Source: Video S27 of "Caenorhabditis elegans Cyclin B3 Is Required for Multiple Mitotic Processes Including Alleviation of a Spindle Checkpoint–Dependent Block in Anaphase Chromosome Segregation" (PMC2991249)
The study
The authors deplete the B-type cyclin CYB-3 by feeding worms bacteria that express double-stranded RNA, film fertilised oocytes and one-cell embryos, and compare cell division with controls and with embryos depleted of other proteins.

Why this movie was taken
It is one of a set following dynein, a minus-end directed microtubule motor, under different RNAi treatments. It shows a one-cell embryo from an OD203 hermaphrodite fed cyb-3 dsRNA bacteria mixed with control (empty vector) bacteria, the mixture used for comparison with double depletions. Green is GFP::DHC-1, the tagged dynein heavy chain; red is mCherry::histone H2B, marking chromosomes. Single panel, both channels merged; a companion movie shows the GFP::DHC-1 signal. Spinning disk confocal, 1 µm z-sections. The methods give 30 s between images for live imaging; playback is 2.5 frames per second. No clock or scale bar is visible in the frames supplied.

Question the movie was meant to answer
Where is dynein, relative to the chromosomes, over time in a one-cell embryo depleted of CYB-3, and what do the chromosomes do?

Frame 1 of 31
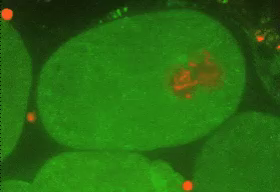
This is a fertilised *C. elegans* egg in its first mitosis, when maternal and paternal pronuclei must meet, condense their chromosomes and place them on a shared spindle. Dynein, reported by GFP::DHC-1, walks toward microtubule minus ends. In other work on this embryo it draws the pronuclei together, helps hold centrosomes at the nuclear envelope, pulls on spindle poles from the cortex, and loads onto kinetochores after envelope breakdown, where it can carry off checkpoint proteins. CYB-3 is a B-type cyclin that activates CDK-1, so its depletion tests whether this mitotic kinase activity is needed for dynein's positioning and for chromosome segregation.

Here the embryo is in prophase, with its two pronuclei already side by side near one end, probably the posterior, where they normally meet. Histone H2B marks condensed threads clearly in the more central pronucleus; its neighbour shows mostly hazy signal, perhaps because its chromosomes lie partly outside the focal plane. Both pronuclei keep unincorporated histone inside and largely exclude dynein, so their envelopes probably still form a barrier. Dynein is spread through the cytoplasm with no clear enrichment on chromosomes. A faint brighter patch beside the junction between the pronuclei may be a centrosome.

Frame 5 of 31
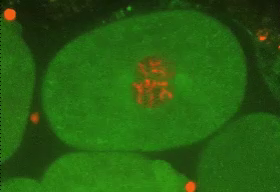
The embryo has centred its joined pronuclei and turned them so that the future spindle lies along the cell's long axis. Over about two minutes the pair moved from near one end to mid-cell, quickly at first and then slowing, and the line joining the two pronuclei swung until it lay across the embryo. Dynein now forms diffuse patches on opposite sides of their junction, almost certainly the two centrosomes, which supports the earlier guess about the faint patch. In other work, dynein pulling on astral microtubules drives this centration and rotation, so that function probably persists despite CYB-3 depletion.

Condensation has also progressed: histone H2B now marks distinct short rods in both pronuclei, so the neighbour's earlier haze was probably partly a matter of focus. Free histone still fills both pronuclei, suggesting that their envelopes remain largely closed. Dynein shows no obvious enrichment on chromosomes, as expected if kinetochores are still shielded from it.

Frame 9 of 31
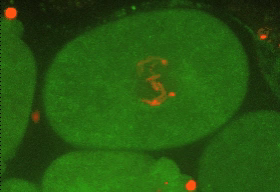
The embryo has passed from late prophase into nuclear envelope permeabilisation and very early prometaphase. Over the first minute the chromosomes shortened into thick rods inside both pronuclei while unbound histone H2B began to fall; over the next minute the rest of it disappeared, as expected once envelopes leak. In other work, loss of this free histone marks envelope breakdown (PMC9273622).

GFP::DHC-1 lags behind. It stayed fully excluded from both pronuclei until about 30 seconds ago, and only now is it seeping in, leaving the former nuclear areas still slightly darker than the cytoplasm. The same lag is seen in this study's control embryo and in other work (PMC9273622), so it does not point to a CYB-3 defect. No dynein enrichment on the chromosomes is visible yet: their overlap with the motor in the merge is no brighter than the surrounding cytoplasm, so kinetochores have probably not loaded it.

The chromosomes form two uneven arcs, still roughly one per pronucleus, with one bright chromosome or fragment set off toward a centrosome. Microtubules may be starting to gather them, but no compact metaphase plate has formed. Centrosomal dynein is faint and diffuse.

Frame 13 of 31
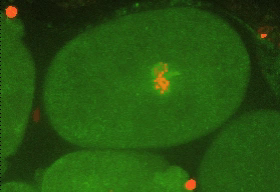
The embryo is in prometaphase and loading dynein onto its chromosomes while spindle microtubules probably gather them. Within 30 seconds GFP::DHC-1 levelled with the cytoplasm in the former nuclear areas and began to outline individual chromosomes; 30 seconds later it was about 1.5 times the cytoplasm on them, and it has since risen to about 1.7 times, with a weaker halo around. Outlining of single chromosomes is what kinetochores running along holocentric chromosomes should look like, so kinetochore recruitment probably works despite CYB-3 depletion. In this study's control embryo, dynein instead forms a fainter cloud on the spindle, with the chromosomes darker than the cloud, so the loading here looks unusually strong.

The two chromosome arcs drew together within about 90 seconds, and the outlying chromosome either joined them or left the focal plane. As they gathered, the group moved toward the probable posterior by about 7% of the cell length, then came partly back, as if pulling forces on the young spindle were uneven. The cluster remains irregular, with two lobes that may still reflect the parental sets, rather than a flat metaphase plate.

A dynein-rich rod with little or no visible histone now points from it toward one pole, perhaps motor on spindle microtubules, kinetochore material being carried poleward, or an unaligned chromosome largely out of focus. No chromosomes have separated yet.

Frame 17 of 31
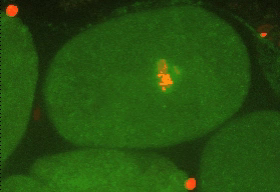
The embryo remains in a prometaphase-like state: its chromosomes are packing toward a plate, but sister chromatids have not visibly separated. Over about two minutes the cluster narrowed into an irregular band across the spindle axis, still with a hazier and a denser lobe. In other work, wild-type embryos start anaphase about 130 seconds after envelope breakdown (PMC3411242), and this study's control embryo does so at about two and a half minutes; this embryo, roughly four minutes past it, is delayed.

Dynein stays on the chromosomes throughout, steady at about 1.6 to 1.7 times the cytoplasm, with local foci twice as bright and a halo around them. In the control embryo dynein near the spindle had already peaked and faded by the equivalent time, so the motor is being held here rather than released. Persistent kinetochore dynein would fit attachments that are incomplete, or motor that has loaded but is not carrying its cargo away; its movement is not resolved here.

The dynein-rich rod beside the band has now become a short body carrying faint histone H2B. It is therefore more likely an unaligned chromosome, whose DNA lay mostly out of focus, than bare spindle or stripped kinetochore material. Its dynein, among the brightest in the cell, would fit a kinetochore lacking stable attachment, although microtubules are not labelled.

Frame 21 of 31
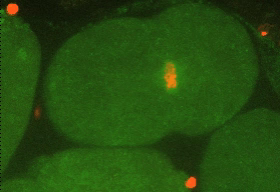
The embryo has begun cytokinesis while its chromosomes remain a single plate, so cortical contraction has become uncoupled from sister separation. Within a minute the stray chromosome joined the plate or left focus, a brief protrusion toward the opposite pole disappeared, and the band compacted. Shallow indentations appeared about five minutes after free histone left the pronuclei, then deepened into furrows on both sides, close to the level of the unsplit plate; sisters moving apart along the spindle should be visible in this view. This study's control embryo furrows three to four minutes after the same landmark, so the cortex is at most a minute or two late.

In control embryos, furrowing follows anaphase, when falling CDK-1 activity permits RhoA-driven actomyosin contraction. Here that activity has perhaps dropped enough to release the furrow, while sister cohesion, or too little pulling force, keeps chromatids together. Losing the cyclin may also release the furrow more directly: in fly cells, cyclin B3 restrains furrowing, and its depletion lets some cells cleave through unsegregated chromosomes (PMC7660922). Either way, this is more than a simple delay.

GFP::DHC-1 remains concentrated on the plate, undiminished at about 1.6 to 1.7 times the cytoplasm, with a weaker halo beside it. In the control embryo the motor has left the chromosomes by the time the furrow forms, so its persistence here is abnormal.

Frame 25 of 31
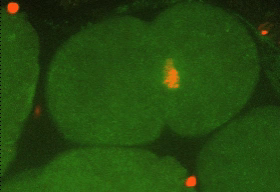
The embryo is continuing cytokinesis without segregating its chromosomes. Over about two minutes the furrows became sharper and deeper, mostly in the first minute, probably as actomyosin tightened, but the two halves remain joined across about three quarters of the original cell width. Histone H2B still marks one compact, wedge-shaped mass with no lasting gap, so sisters have not visibly moved apart about eight minutes after envelope breakdown. Its small changes in width reverse between time points and do not indicate anaphase.

The chromosomes also show no decondensation or nuclear re-formation, so cortical and chromosomal exit from mitosis remain out of step. They now lie slightly to the smaller, probably posterior, side of the furrow plane. If ingression completed there, one daughter could receive nearly all the DNA.

GFP::DHC-1 stays on the plate as bright foci, about 1.5 to 1.6 times the cytoplasm, while the halo around it thins a little. Spindle-associated motor may be dispersing slowly while the chromosome-bound pool holds, so losing motor altogether is an unlikely explanation for failed segregation.

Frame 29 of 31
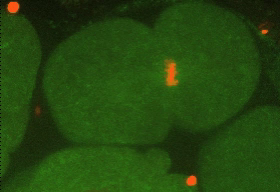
The embryo is still trying to divide around an unsegregated plate, but ingression has slowed. Over about two minutes the furrow deepened modestly on one side, while the opposite furrow grew blunter and shifted toward the smaller, probably posterior, half with little deepening. The furrow plane has therefore moved closer to the plate, so my suggestion that one daughter would receive nearly all the DNA is less secure; the furrow could instead meet the chromosomes.

About ten minutes after envelope breakdown, histone H2B marks a narrower, straighter band with a small foot toward the posterior. Its compactness suggests that spindle forces still hold chromosomes in alignment and that sister cohesion persists. Separase may remain inhibited through the spindle checkpoint: in other work, the metaphase arrest after CYB-3 loss requires checkpoint activity (PMC7660922). This movie alone cannot separate that from weak pulling forces.

GFP::DHC-1 is still clearly enriched on the plate, about 1.55 times the cytoplasm and partly drawn out as a line of foci along it, with a fainter halo. Changes of overlap in the merge mostly follow histone brightness, which varies together with that of nearby bright bodies outside the embryo, rather than dynein.

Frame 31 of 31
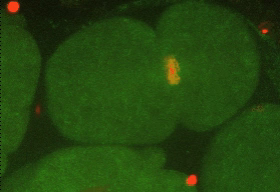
The embryo ends the movie still in its mismatched state, with the cortex dividing while the chromosomes stay at metaphase. Over this last minute, about eleven minutes after envelope breakdown, histone H2B marks one plate with no parallel sister sets, decondensation or nuclear re-formation. The plate looks slightly broader, dimmer and more ragged, but this change is too small to call separation and could come from focus.

The furrow persists without closing. Both sides shift a little further toward the smaller, probably posterior, half, so the furrow plane now lies close to the edge of the plate; whether the chromosomes will be cut or displaced, or the furrow will regress, remains unseen.

GFP::DHC-1 remains on the plate at about 1.5 to 1.6 times the cytoplasm, essentially the level it reached within a minute or two of envelope opening. The stronger overlap in the merge comes from dimmer histone rather than renewed loading. Overall, dynein reached the chromosomes, they aligned without CYB-3, and the motor then stayed; anaphase separation failed, and the movie alone does not reveal which downstream step is blocked.

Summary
This one-cell embryo carried out early mitosis but never visibly separated its sister chromatids. Times assume 30 s per frame. From 0 to 2 min the joined pronuclei centred and rotated, work attributed to dynein in other studies. Unbound histone left the pronuclei by about 4 min, while dynein was still partly excluded. GFP::DHC-1 first outlined the chromosomes at about 4.5 min, reached about 1.5 times the cytoplasm by 5 min, and then stayed at 1.5 to 1.7 times until the end at 15 min, probably at kinetochores. By 8 min the chromosomes had packed into an irregular plate with one dynein-rich stray body beside it, which by 9 min had joined the plate or left focus. Furrows appeared at about 9 min and deepened, yet histone H2B still marked a single plate at 15 min, about 11 min after histone loss. In other work wild-type embryos enter anaphase about 130 s after envelope breakdown (PMC3411242). The cortex apparently responded to mitotic exit, or to a furrowing cue, while the chromosomes stayed metaphase-like. The furrow had not closed when the movie ended.

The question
The merge, read with the companion GFP::DHC-1 movie of the same embryo, largely answers this. Dynein is excluded from the pronuclei until about frame 8 and weakly marks centrosomes (frames 4–9). It outlines the chromosomes at frame 10, is strong by frame 11, surrounds plate and stray chromosome at frame 17, and stays on the plate as foci through frame 31. The halo beside the plate fades modestly; the plate signal hardly does. In the study's control embryo dynein forms a fainter spindle cloud that peaks about 2 min after envelope opening and is gone from the chromosomes by about 3.5 min, as sisters separate. Dynein here is therefore recruited but retained. The chromosomes condense, congress and remain one plate during furrowing (frames 21–31). With one embryo per condition, retention could be a cause of the block or simply a mark of staying in metaphase. In the companion embryo also depleted of checkpoint protein MDF-1, sisters separate and the dynein overlap fades, and other work reports that the arrest needs checkpoint activity (PMC7660922) and attributes it to poor dynein-dependent removal of checkpoint proteins (PMC3411242).

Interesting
1. The cortex furrows around an unsegregated plate (frames 19–31), only a minute or two later than in the control. Cortical and chromosomal exit may be differently regulated, or cyclin B3 may itself restrain the furrow, as in fly cells, where its loss lets some cells cleave through unsegregated chromosomes (PMC7660922). I am confident of the mismatch but not its cause. Imaging cyclin B1, securin and active RhoA, with and without checkpoint depletion, would test this.

2. Dynein arrives normally but does not leave: its level on the plate is nearly flat for ten minutes (frames 11–31). Kinetochores may lack mature attachments, or loaded motors may be unable to carry cargo away. I am confident of the retention, unsure of the reason. Photobleaching GFP::DHC-1 on the plate, with MDF-1 or MDF-2 imaged alongside, would show whether the motor is static or turning over.

3. The chromosomes move about 7% of the cell length toward the probable posterior as they gather (frames 9–12), partly return (frames 13–18), then settle posterior again as furrowing starts (frame 19), while the furrow becomes oblique and shifts toward them. Asymmetric cortical pulling may persist without separating sisters. I am fairly sure of the displacement, less of its cause. Tubulin imaging, spindle cutting and GPR-1/2 depletion would test it.

